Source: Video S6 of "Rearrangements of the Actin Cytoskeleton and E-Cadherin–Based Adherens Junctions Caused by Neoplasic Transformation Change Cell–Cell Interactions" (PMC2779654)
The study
The authors compare a nontransformed rat liver epithelial cell line, IAR-2, with transformed lines derived from it. They look at the actin cytoskeleton, E-cadherin-based cell-cell junctions and how the cells behave when they touch one another.

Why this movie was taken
It is the nontransformed case in a pair of movies that follow junctional E-cadherin in living cells; the other movie shows a transformed line. IAR-2 cells stably expressing GFP-tagged E-cadherin (a cell-cell adhesion protein) were filmed in sparse culture, with no drug treatment mentioned. Two panels show the same field: the left, in grey on black, appears to be GFP-E-cadherin fluorescence (brighter where more of it gathers); the right appears to be the differential interference contrast (DIC) view of the cells, with the clock printed in it. The panels themselves are not labelled. Images are 10 min apart, from 0 to 170 min (18 frames). No scale bar is visible in the frames supplied.

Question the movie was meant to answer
Where is E-cadherin found in these cells, and how does its distribution behave over time as the cells interact?

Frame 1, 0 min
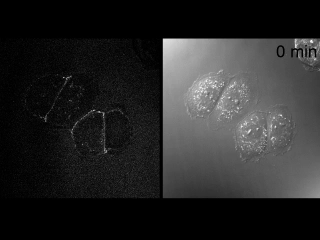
These IAR-2 cells are nontransformed liver epithelial cells, held together by E-cadherin. Its extracellular domains bind E-cadherin on the neighbour, while its tail connects through catenins to actin. In other epithelia, junctions persist even though their cadherin is continually delivered, clustered and endocytosed. The movie asks where GFP-E-cadherin gathers in living cells and whether that pattern holds as sparse cells spread, move and touch; a companion movie does the same for a transformed line.

At the start, the cells sit as two pairs, with part of another cell at the field's edge. Within each pair, E-cadherin is concentrated in a thin, continuous, nearly straight line that matches the cell boundary in DIC, so these junctions are already established. The signal is stronger where the junctions meet the free margins; cadherin often accumulates at the edges of contacts (PMC3722483). The lower-left cell's margin facing the upper pair is as bright as a junction, and a thin lamella from the upper pair's right-hand cell reaches most of it, so this is probably a young contact between pairs. Free margins are not empty, though: the lower-right cell carries a clear, weaker arc where it touches no neighbour, and the other cells carry faint, beaded ones. The lower-right arc lies slightly behind the lamella's edge, perhaps on the marginal actin bundle that related IAR cells have at free edges (PMC7140442). Scattered cytoplasmic puncta may be E-cadherin in transport vesicles.

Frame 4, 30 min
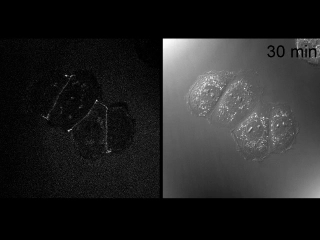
The two pairs are now joined as one four-cell group through a straight E-cadherin junction, which supports the earlier guess of an early contact between them. The lower-left cell's curved facing margin becomes angular by 10 min and nearly straight by 20 min, then changes little, with the upper pair's right-hand cell flush against it. The contact also lengthens toward the lower pair's own junction, while that junction's inner end advances toward the upper pair, making it about a tenth longer. Spreading lamellae probably bring more membrane into contact, where E-cadherin binding and clustering retain it. Straightening suggests line tension, perhaps from actomyosin coupled through catenins, though actin is not visible here.

E-cadherin is bright at the new junction's ends, as at the older ones. A short bent segment links its upper end to the lower pair's junction, but this is not yet a three-cell contact: the upper cell's edge stops at the bend, in both DIC and the cell's dark silhouette against the fluorescent medium, and open medium borders the segment. E-cadherin there lines the lower-left cell's still-free margin, next to the advancing neighbour. Both original junctions persist, while E-cadherin on several other free margins, including the lower-right cell's arc, looks fainter, consistent with retention at contacts.

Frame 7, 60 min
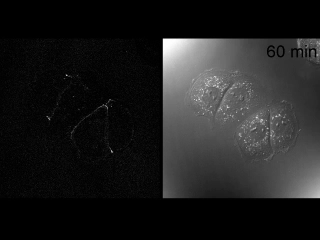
The upper pair's right-hand cell is now bridging the last gap and reaching the lower-right cell, so a three-cell vertex is forming. Its edge advances past the bend and closes the strip of open medium between 30 and 40 min, and the bent segment shortens as it is taken into the contact. A short E-cadherin line appears just beyond the meeting point by 40–50 min, and by 60 min forms a branch about a quarter as long as the lower pair's junction. E-cadherin therefore gathers along the new boundary within roughly 10–20 min of the cells meeting. The inter-pair junction now runs almost directly into the lower pair's junction.

At its other end, the contact loses its sharp, bright corner between 50 and 60 min and curves around the lower-left cell, continuing as a faint line. The neighbour's lamella may be extending the contact there, or slackening tension may let the edge round up; DIC does not settle it.

Both older junctions persist. Their middles dim, the lower pair's most, but cell-free medium beside the lower pair dims in nearly the same proportion, so much of this is an imaging change and says little about E-cadherin loss. Junction ends remain brighter than middles. Faint E-cadherin still lines the lower-right cell's free margin, so retention at contacts is not absolute.

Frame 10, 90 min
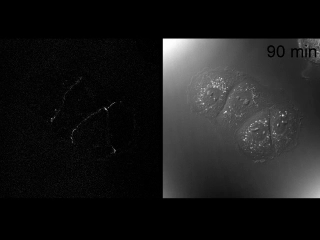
The upper pair's right-hand cell is now engaging both lower cells. The E-cadherin branch beyond the meeting point lengthens further, clearest at 80 and 90 min, and lines up with the inter-pair junction, while DIC shows the facing margins close together there. This strengthens the three-cell vertex reading: E-cadherin is probably being captured as their lamellae overlap. At the other end, E-cadherin strengthens along a short segment rounding the lower-left cell, favouring contact extension over simple slackening.

The older junctions diverge. The lower pair's becomes very faint mid-length by 90 min, keeping bright ends, but the cell-free medium beside it also falls to its lowest level so far, so this probably reflects imaging more than lost adhesion. The upper pair's instead becomes a clearer, beaded line between 70 and 80 min, just as the bright patches on its neighbouring upper margin disappear and the line extends to that margin. The medium beside this pair barely changes, so a local gain is plausible. E-cadherin may be redistributing from margin to contact, or the contact may have grown along the margin, but a focus shift could also contribute, and 10-min sampling cannot separate lateral flow from endocytosis and redelivery.

The separate cell at the field's edge now shows a forked process pointing toward the group; it does not reach it.

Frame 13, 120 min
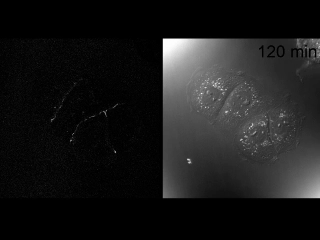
The four-cell group is still building its newest contact while keeping the others. The branch where the upper pair's right-hand cell meets the lower-right cell continues to lengthen and by 120 min is about half as long as the lower pair's junction, roughly twice its length at 60 min. Textured lamellae fill the gap there in DIC. The three-cell vertex meanwhile slides toward the lower pair, which slightly shortens the junction between the two lower cells. The upper cell is probably wedging in between them as its boundaries with both grow, or tension along the lower pair's junction is pulling the vertex in; neither force is visible.

Along the lower pair's junction, the middle brightens into a continuous line at 100 min, stays traceable at 110, and is faint again at 120. The cell-free medium beside it brightens and fades in step, so this is best read as shifting illumination or focus. Recovery does show that E-cadherin had not been lost there. Its ends stay brighter throughout.

The inter-pair junction keeps a smooth arc until 110 min, then looks straighter near the vertex with a bend around the lower-left cell, perhaps from changing tension. The lower-right cell's faint free-margin line fades toward noise, too weak to interpret.

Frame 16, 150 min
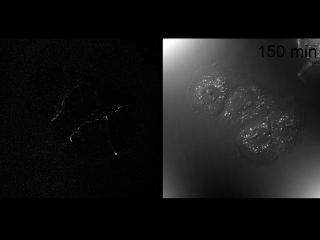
The four-cell group keeps its contacts but is still adjusting their shape. The inter-pair junction near the vertex shifts further toward the lower pair, and the three-cell vertex moves with it a little in each frame. The outer end of the lower pair's junction hardly moves after 130 min, so that junction shortens by about a tenth. The newest contact, between the upper pair's right-hand cell and the lower-right cell, has stopped lengthening. The upper cell is probably spreading against its neighbours, or tension is rebalancing at the vertex; without actin or force data, neither can be ruled out.

E-cadherin still marks every contact, but less continuously: the newest contact has a gap next to the vertex at 130 and 150 min, with a continuous line only at 140, and the inter-pair line is broken into dashes. At the opposite end of the inter-pair junction, the bend sharpens into a step and E-cadherin keeps a small hook around the lower-left cell. The lower pair's middle stays very faint, only slightly clearer at 140 min. The upper pair's junction becomes broader and more broken by 150 min. Its DIC groove softens too, so membrane overlap or a focus change is likelier than lost adhesion.

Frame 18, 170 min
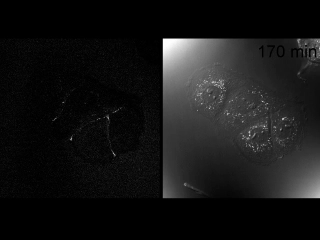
The four-cell group ends the movie still joined, with E-cadherin concentrated at its contacts. The lower pair's junction, barely traceable along its middle at 150 and 160 min, forms a continuous line from the vertex to its outer end at 170 min. The cell-free medium beside it brightens several-fold in the same frame, so this is probably a change of illumination or focus. The upper pair's junction fades to a thin, broken line as the medium near it darkens, and the cells stay apposed in DIC, so this is not evidence of lost adhesion either. The recovered line does show that E-cadherin was still present between the lower cells.

The vertex nearly stops drifting and keeps a compact, roughly triangular E-cadherin accumulation, as expected where three cells meet. The contact between the upper pair's right-hand cell and the lower-right cell remains, with a gap beside the vertex. The inter-pair junction is more broken than before, with dashes near the vertex, a diffuse middle and faint spots on the upper cell's side, perhaps because the membranes now overlap obliquely. At its far end, the hook condenses into a spot at 160 min as the adjoining kink smooths, perhaps through local tension or membrane retraction. Over 170 min these nontransformed cells formed two new contacts and kept their old ones.

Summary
Nontransformed IAR-2 cells adhere by binding E-cadherin on their neighbours; in other epithelia, catenins link it to actin while delivery and endocytosis renew it. At 0 min, each of two cell pairs already has a narrow E-cadherin junction, and the lower-left cell's bright facing margin probably marks a young contact between pairs. By 20–30 min that margin straightens and lengthens, joining the pairs into a four-cell group. The upper pair's right-hand cell then closes the remaining gap between 30 and 40 min and meets the lower-right cell: an E-cadherin branch appears there by 40–50 min and about doubles in length from 60 to 120 min, creating a three-cell vertex. From about 70 to 150 min the vertex slides toward the lower pair, whose own junction shortens, then settles. The lower pair's E-cadherin line dims and recovers, notably at 100 and 170 min, but cell-free medium beside it does the same. The upper pair's junction becomes curved, then broader and broken by 150 min, and the inter-pair line becomes broken late. No cells separate.

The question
GFP-E-cadherin gathers mainly in narrow lines along cell-cell boundaries, often brightest at junction ends and near the vertex. Free margins carry weaker, patchy arcs, clearest on the lower-right cell early on. As cells interact, E-cadherin lines the growing contact (0–30 min) and then a second new one (40–120 min), appearing within roughly 10–20 min of the cells meeting. Contacts persist to 170 min while their length and shape change. The movie answers location and persistence well. It says little about E-cadherin amount or turnover, because much of the brightness change is shared with the medium, and focus, bleaching and 10-min sampling hide the rest. One four-cell group cannot establish what is typical. In the companion movie of transformed cells, bright continuous outlines present at the start are broken or gone within about 80 min as cells rearrange, a clear contrast in pattern, though dimming affects that movie too.

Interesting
First, the lower pair's outer junction end stays much brighter than its middle, even when the middle nearly vanishes. Tension or local delivery may retain E-cadherin there; cadherin is often enriched at contact edges (PMC3722483). Membrane folding could also brighten it. The difference between end and middle is clear, but the middle's fading and recovery are probably imaging. FRAP at ends and middles, with a membrane marker and z-stacks, would separate these.

Second, the lower pair's junction grows by about a fifth until 40 min, as its inner end advances to meet the upper pair, then shortens by about a fifth from 60 to 150 min as the upper cell's contact with the lower-right cell doubles. The upper cell may be wedging between its neighbours, or the shrinking junction may pull the vertex. I am confident of the lengths, not of the force. Laser ablation with an actin reporter would test tension.

Third, DIC-bright granules become more tightly ringed around the nucleus, from about 90 min in the upper-left cell and most clearly by 160–170 min in the lower-left, while the outer cytoplasm clears. Organelles may be gathering centrally, or flattening may expose clear lamella. Confidence is low to moderate; organelle markers, cell-height measurements and microtubule disruption would distinguish these.

